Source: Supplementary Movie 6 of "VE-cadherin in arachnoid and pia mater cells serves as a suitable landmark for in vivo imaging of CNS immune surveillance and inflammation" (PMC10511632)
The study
The authors use two-photon microscopy through surgical windows in anaesthetised female VE-cadherin-GFP knock-in mice to view the layers covering the brain and spinal cord, and follow tracers and T cells in health and neuroinflammation.

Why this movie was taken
It is part of the tracer tests in inflamed animals. The mouse has EAE, an induced autoimmune neuroinflammation (day 14 after immunization, clinical onset), and is imaged through a cervical spinal cord window. During imaging, 2.5 µl of 3 kDa TRITC-dextran (red) is infused at 1 µl/min into the cisterna magna, a cerebrospinal fluid space. Green: VE-cadherin-GFP at cell junctions, in blood vessel walls and in the arachnoid and pia mater. Blue: second-harmonic signal from collagen, marking the dura mater. After a title card, a top view (left) and a side view (right) are shown. The field is 400 × 400 µm, as z-stacks with 2 µm spacing. The clock reads h:mm:ss and ends near 45 min 43 s. Scale bars 50 µm.

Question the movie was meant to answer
Where does a small tracer infused into the cerebrospinal fluid appear at the spinal cord during neuroinflammation, and when?

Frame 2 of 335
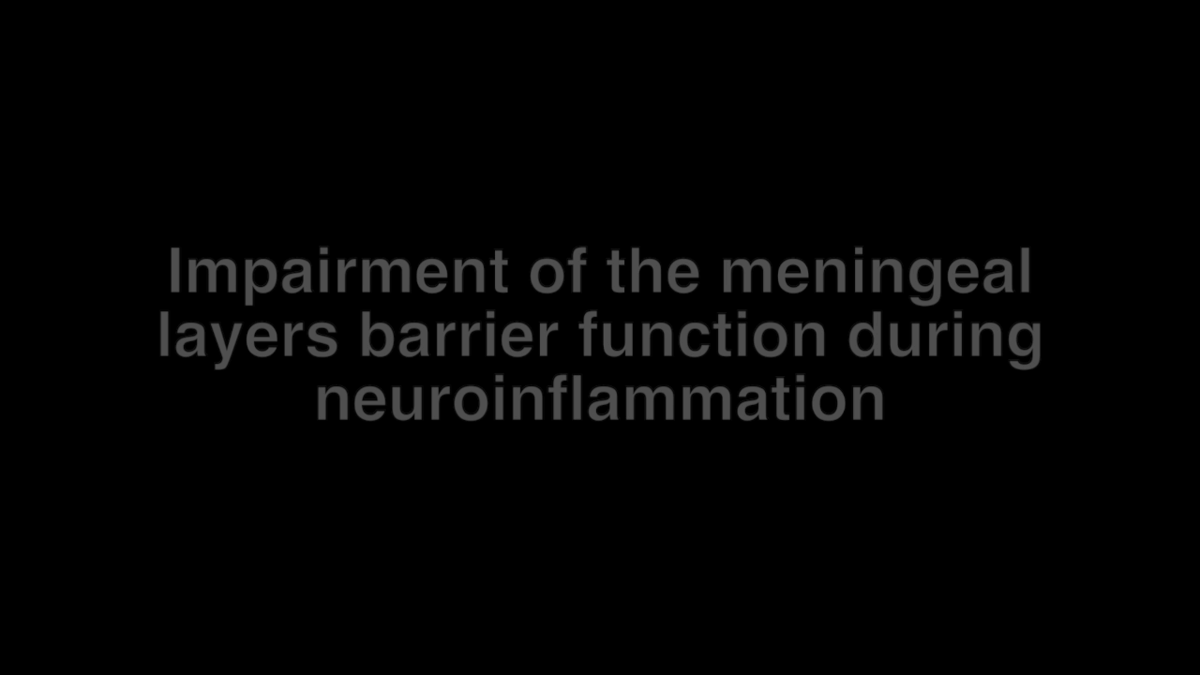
The spinal cord lies beneath three meningeal layers. The outer dura is rich in collagen, the arachnoid is a sheet of cells joined by tight and adherens junctions, and the pia covers the cord itself. Cerebrospinal fluid fills the subarachnoid space between arachnoid and pia. In health, other work shows that arachnoid junctions separate this fluid from the dura, whose vessels are leaky, while the pia and the underlying glia limitans shape what passes toward the cord. VE-cadherin, a junctional adhesion protein, here marks blood vessel walls as well as the arachnoid and pia, and collagen's second-harmonic signal marks the dura.

In EAE, myelin-reactive T cells enter the meninges and cord, and cytokines and proteases could loosen these junctions. At clinical onset, the infused 3 kDa dextran, small enough to slip through modest gaps, will test this: retention in the subarachnoid space would suggest intact borders, whereas signal in the dura or cord would suggest passage across arachnoid or pia, although arrival by other routes, such as along vessels or nerve roots, must be considered.

This frame is only a title card, announcing the authors' conclusion of impaired barrier function; it shows no tissue, so the state of the barriers and tracer cannot yet be judged.

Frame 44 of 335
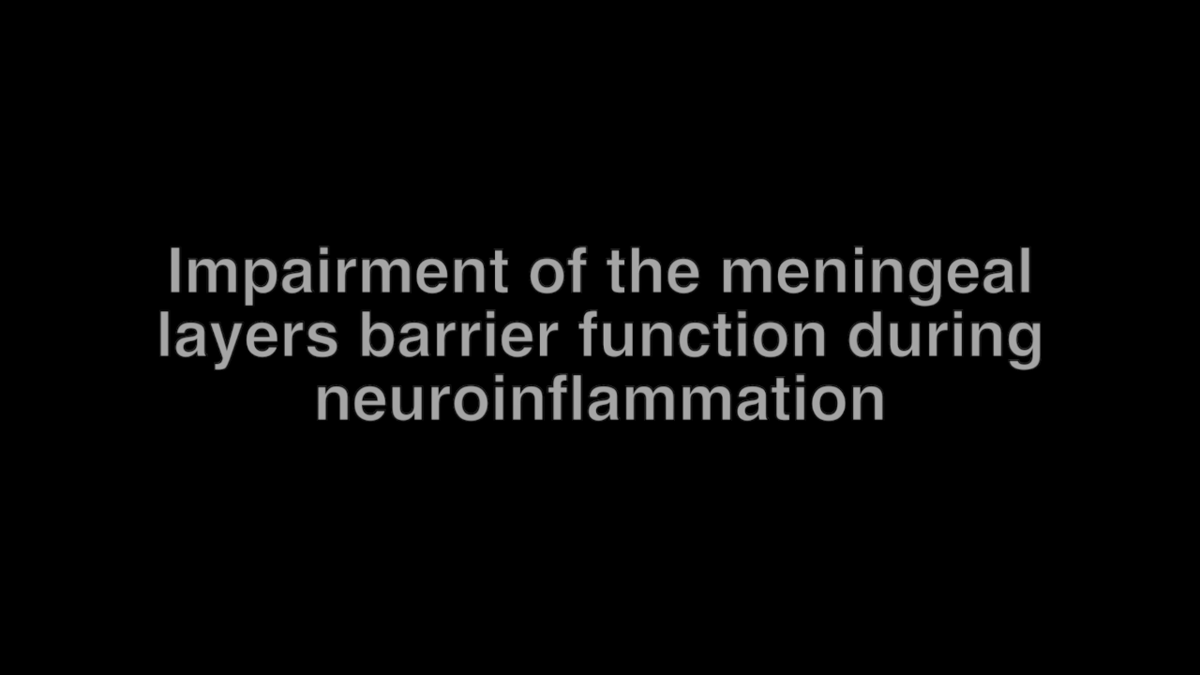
The meninges and spinal cord have not yet come into view: the movie still shows only its title card, so neither the VE-cadherin junctions, the dural collagen nor the dextran can be assessed, and no time in the experiment can be assigned to this interval. The title's claim of impaired barriers remains the authors' conclusion, still to be tested against the tissue.

The most useful thing to look for first will be the state before the tracer arrives. If the VE-cadherin-positive arachnoid and pia can be told apart in side view beneath the dural collagen, each later tracer signal can be assigned to a compartment. The order of filling will then matter: dextran carried by cerebrospinal fluid should probably reach the subarachnoid space first, with dura or cord following if the borders leak.

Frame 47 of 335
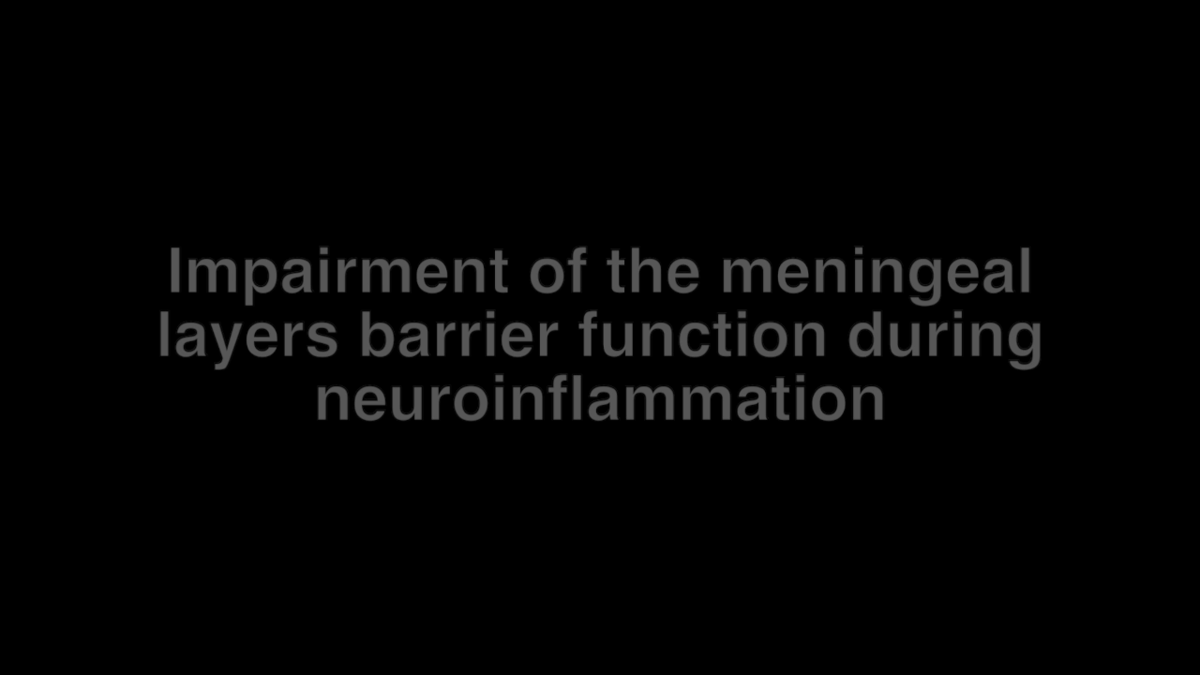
The meninges and cord are still out of view; only the title card is fading, so this interval carries no information about VE-cadherin junctions, dural collagen or dextran, and the fading has no biological meaning.

One caution is worth setting before tissue appears. This movie follows one inflamed animal, so leakage can be called an impairment only by comparison with healthy mice given the same tracer. A 3 kDa dextran is also small enough to diffuse readily, and an infusion of 2.5 µl at 1 µl/min lasts only about two and a half minutes, though it may briefly raise cerebrospinal fluid pressure. Early signal could therefore partly reflect the infusion driving fluid along the cord, whereas a slow spread into dura or cord over the following tens of minutes would fit diffusion or continuing fluid flow across loosened borders better.

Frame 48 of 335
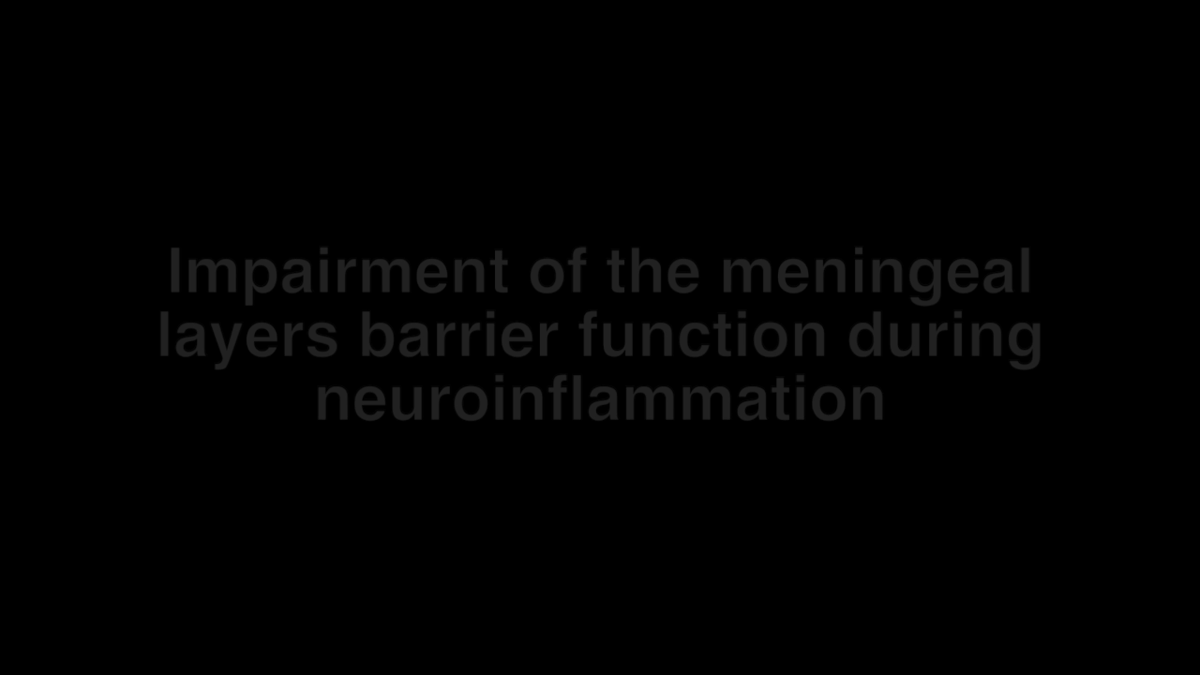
The meninges and cord remain out of view: the title card has only faded further, so this interval says nothing about the VE-cadherin junctions, the dural collagen or the dextran, and the state of the barriers is still untested.

One point will matter when tissue appears. VE-cadherin-GFP reports where the junctional protein sits, not whether the junction is tight. In the arachnoid, sealing is thought to depend largely on tight-junction proteins such as claudin-11, which are unlabelled here. An arachnoid with continuous VE-cadherin outlines could therefore still let a 3 kDa dextran through, and the tracer's position relative to the arachnoid and pia will be the more direct test of barrier function.

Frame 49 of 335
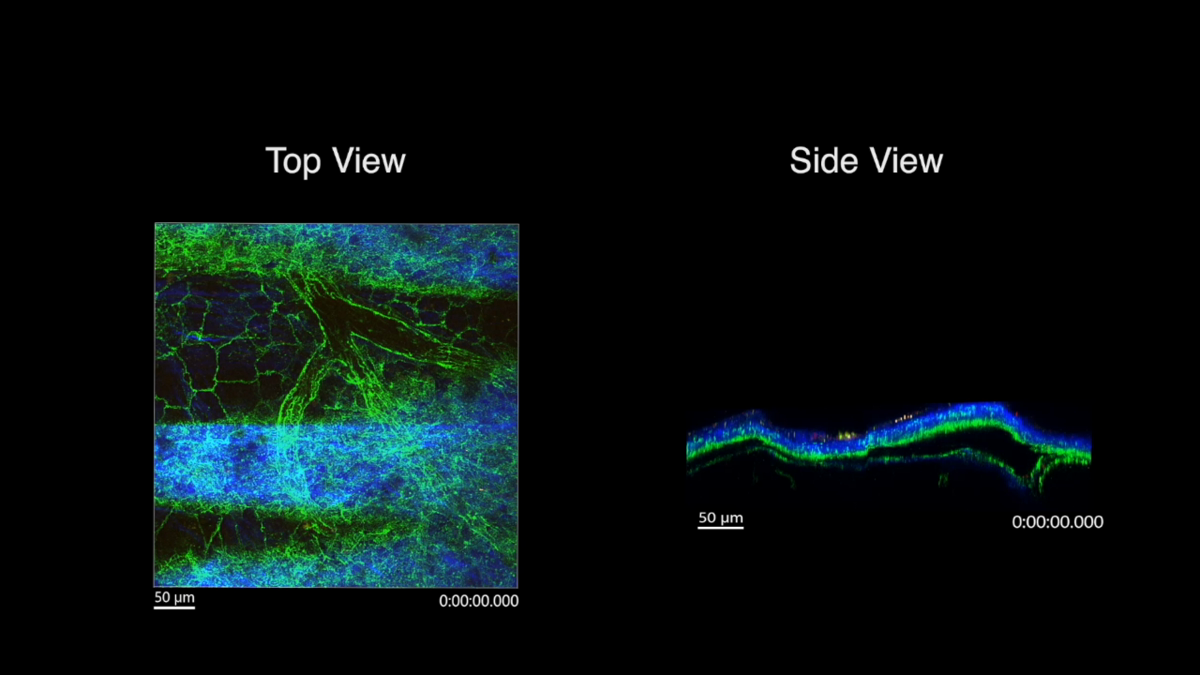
The meninges come into view at clock zero, apparently before the dextran reaches this stretch of cord. In side view, dural collagen lies outermost over a thick VE-cadherin band, most likely the arachnoid, with a thinner band beneath that is probably the pia. The dark gap between them, wide in places and nearly closed in others, would be the subarachnoid space, and it holds no obvious tracer.

From above, fine, dense junctions under the collagen probably belong to arachnoid cells, while the larger polygonal outlines fit flat pial cells. The endothelial cells of a branching vessel have long junctions aligned with its axis, as expected under flow. VE-cadherin outlines persist at clinical onset, so any barrier defect need not involve wholesale junction loss.

A few tracer-channel spots already sit on the outer dura. With the space below dark, they are more likely autofluorescent cells or material than leaked dextran, and should count as baseline.

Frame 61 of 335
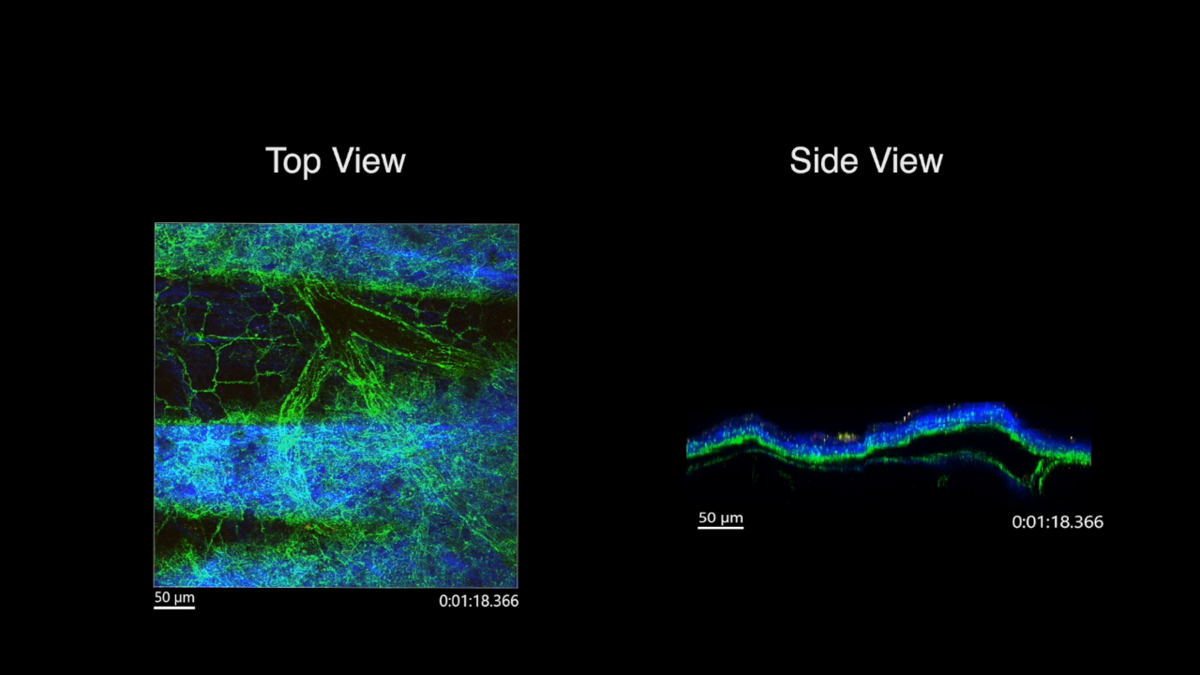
The dextran has not detectably reached this stretch of cord by 1 min 18 s. The subarachnoid space is still dark in side view between the VE-cadherin bands of arachnoid and pia, and neither the dural collagen nor the tissue beneath the pia has gained tracer signal. The clock does not show when infusion began, so this could mean that tracer is still travelling from the cisterna magna or has barely been delivered.

The space also keeps its shape, so there is no visible sign yet of an infusion pressure wave lifting the arachnoid. Endothelial and pial junctions stay in place; one straight pial outline looks more continuous, probably because the tissue shifted slightly in depth rather than because the junction changed within a minute.

The outer-dural spots are partly rearranged, with some fading over the dome and one new at its flank. Moving autofluorescent cells or loose material are possible, but two time points cannot decide, and with the fluid below dark, leakage is unlikely.

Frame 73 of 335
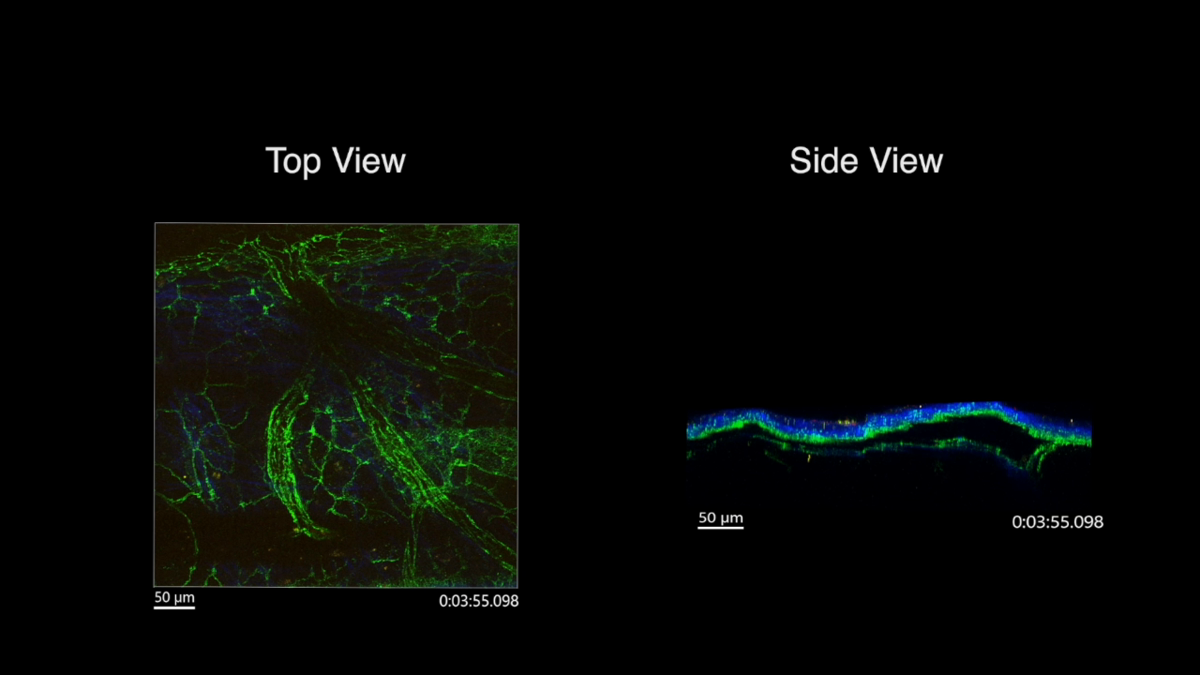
The meninges and cord rise together by roughly 10–15 µm between 2 min 37 s and 3 min 55 s, while the dextran still gives no clear filling of the subarachnoid space. In side view, the arachnoid, pia and dural collagen all sit higher, and part of the outer dura has left the imaged volume. The top view therefore now cuts mostly through the pia and its vessels, so the missing dense arachnoid junctions and collagen reflect depth, not a barrier collapsing.

The dark space also appears slightly wider where arachnoid and pia nearly touched. Added fluid from the infusion could open it and lift the tissue, but a shift of the animal or a slightly different section through the folds could do the same.

Endothelial junctions remain continuous along the vessels. The isolated tracer-channel spots now seen at or below the pia are probably autofluorescent: one beside a vessel was present earlier, and dextran would be expected to spread more diffusely.

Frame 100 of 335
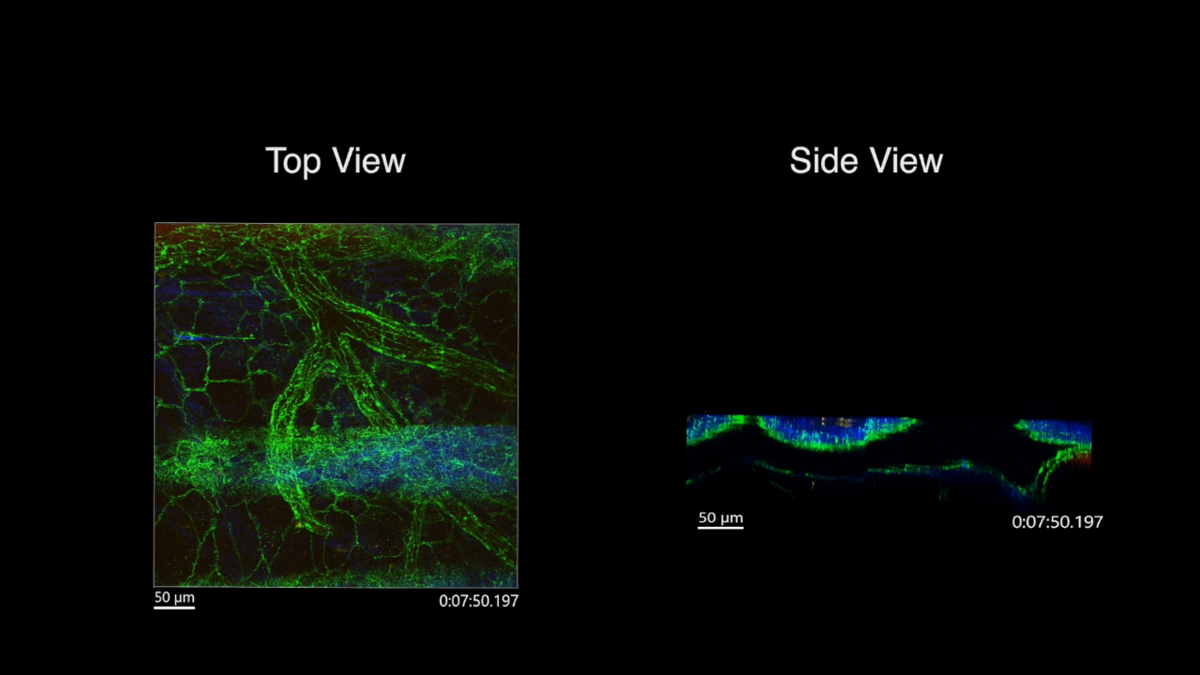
The subarachnoid space opens abruptly between 3 min 55 s and 5 min 13 s: over the shallow trough the arachnoid–pia distance grows from about 14 to 37 µm, reaching 40 µm by 6 min 31 s, and under the domes the arachnoid leaves the imaged volume. Because arachnoid and dura lift while the pia sinks, infused fluid raising cerebrospinal fluid volume is likelier than a shift of the animal. A healthy animal in the same study, infused five minutes into imaging, shows a similar widening soon afterwards, so infusion probably began near this moment here too.

Dextran appears at the same 5 min 13 s time point in a wide channel along one margin and strengthens until 7 min 50 s. Long, axis-aligned VE-cadherin junctions bound this channel and the branching vessel joins it, as in the large surface vein that blood tracer fills in other animals of the study. The tracer is therefore most likely in venous blood. The open lumen of the tributary is still nearly dark, so dextran may have entered the vein upstream, by a route outside this field.

The main space stays dark, and pial and endothelial junctions remain continuous. The arachnoid mesh returning to the top view reflects display depth, not rebuilt junctions.

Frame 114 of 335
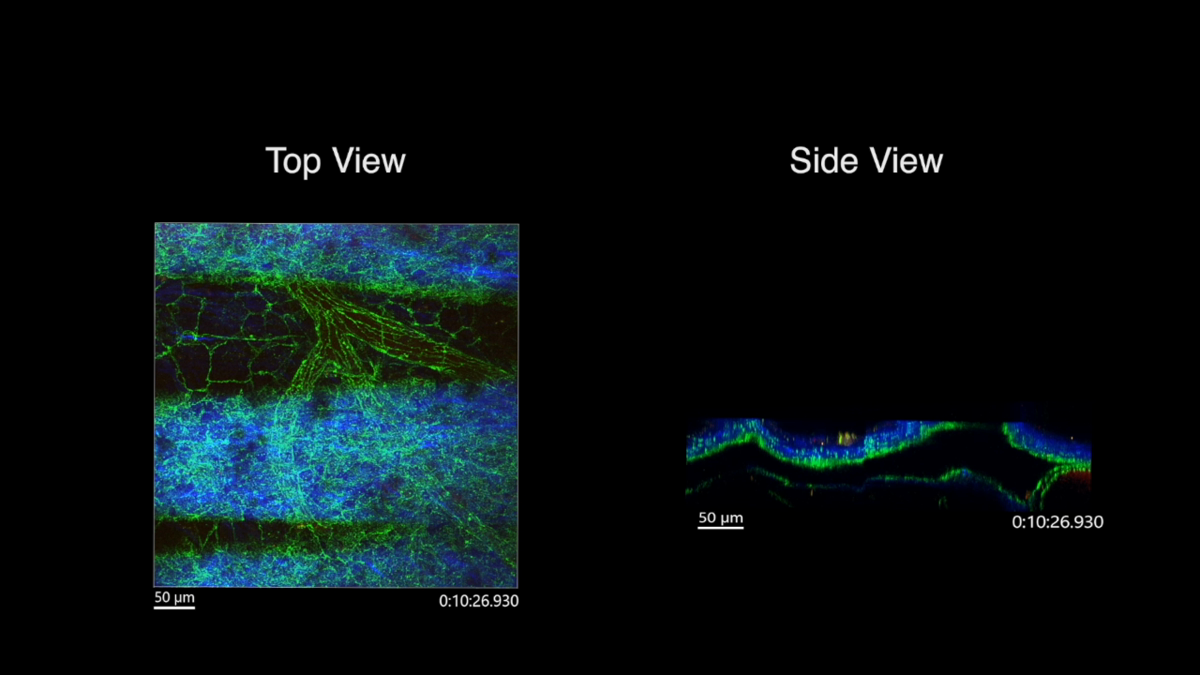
The dextran begins to appear in the branching tributary as well as the large vein. Diffuse signal between the tributary's endothelial junctions becomes visible at 9–10 min, whereas its open lumen held almost none at 5–6 min; the vein had already brightened. A tributary that lags the vein it drains into would fit tracer entering the vein elsewhere first and only later circulating through the small vessels, though differences in vessel depth and thickness could add to the delay.

The arachnoid and dura settle back toward the cord between 7 min 50 s and 10 min 27 s, descending more than the pia, so their distance over the trough falls from about 36 to 27 µm. This would fit pressure relaxing as infused fluid redistributes or drains, though renewed movement could contribute. The wider collagen and arachnoid mesh in the top view is tissue re-entering the imaged volume, not new growth.

The main space remains dark. If infusion caused the opening, it probably pushed tracer-free cerebrospinal fluid ahead of the dextran. Tracer shows no clear spread into dura or across the pia, and the visible pial and endothelial junctions remain continuous.

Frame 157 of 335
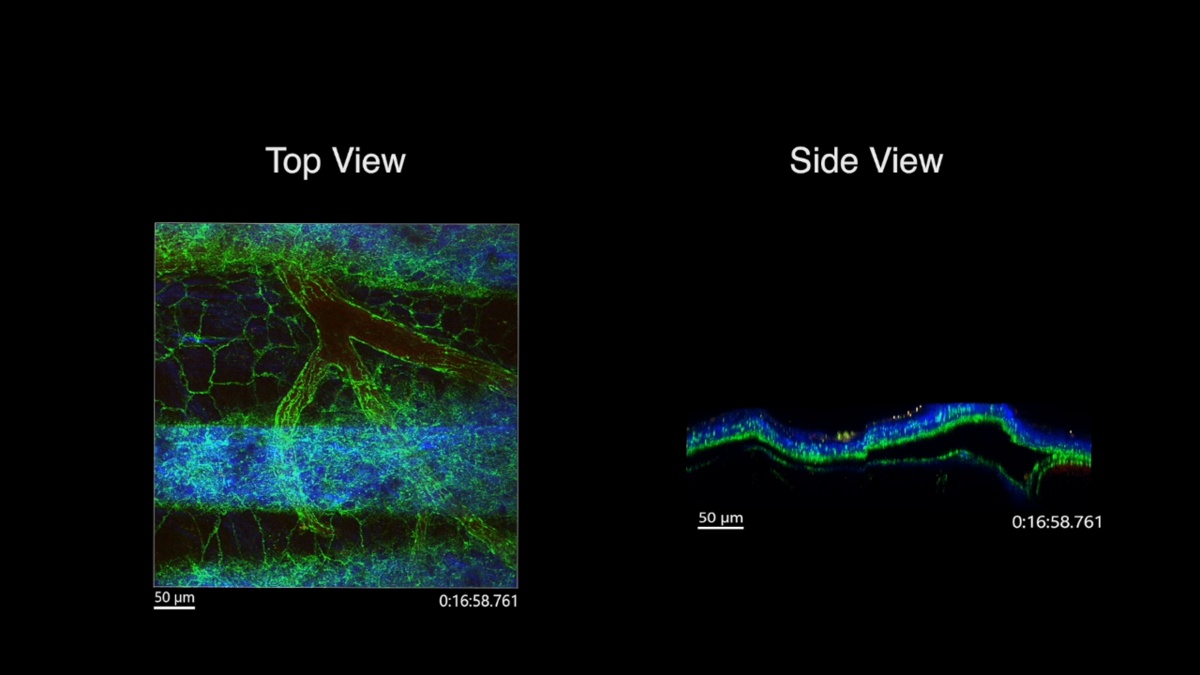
The tributary now fills with dextran-bearing blood. Its luminal signal roughly doubles from 10 min 27 s to about 14 min and then levels off, bounded by continuous VE-cadherin junctions. The section cuts the lumen more openly from about 14 min, which makes it more obvious, but the same lumen was open and nearly dark at 5–6 min, so tracer has truly arrived. The large vein carried tracer first; its signal dips at about 14 min as the layers shift, so absolute brightness also depends on depth.

Dextran could reach the blood when cerebrospinal fluid drains along nerve roots, lymphatic outflow or leaky meningeal borders elsewhere; this field does not show the route. In healthy mice given 3 kDa dextran into a brain ventricle, other work saw a delay before blood signal and favoured lymphatic outflow (PMC5681558). Early blood entry alone does not prove a local barrier defect.

The subarachnoid space keeps closing, from about 27 to 13 µm over the trough by 17 min, close to its starting width, consistent with fluid pressure relaxing. It remains dark, and neither dura nor subpial tissue shows clear diffuse tracer. The sharp vessel edges give no sign of obvious leakage here.

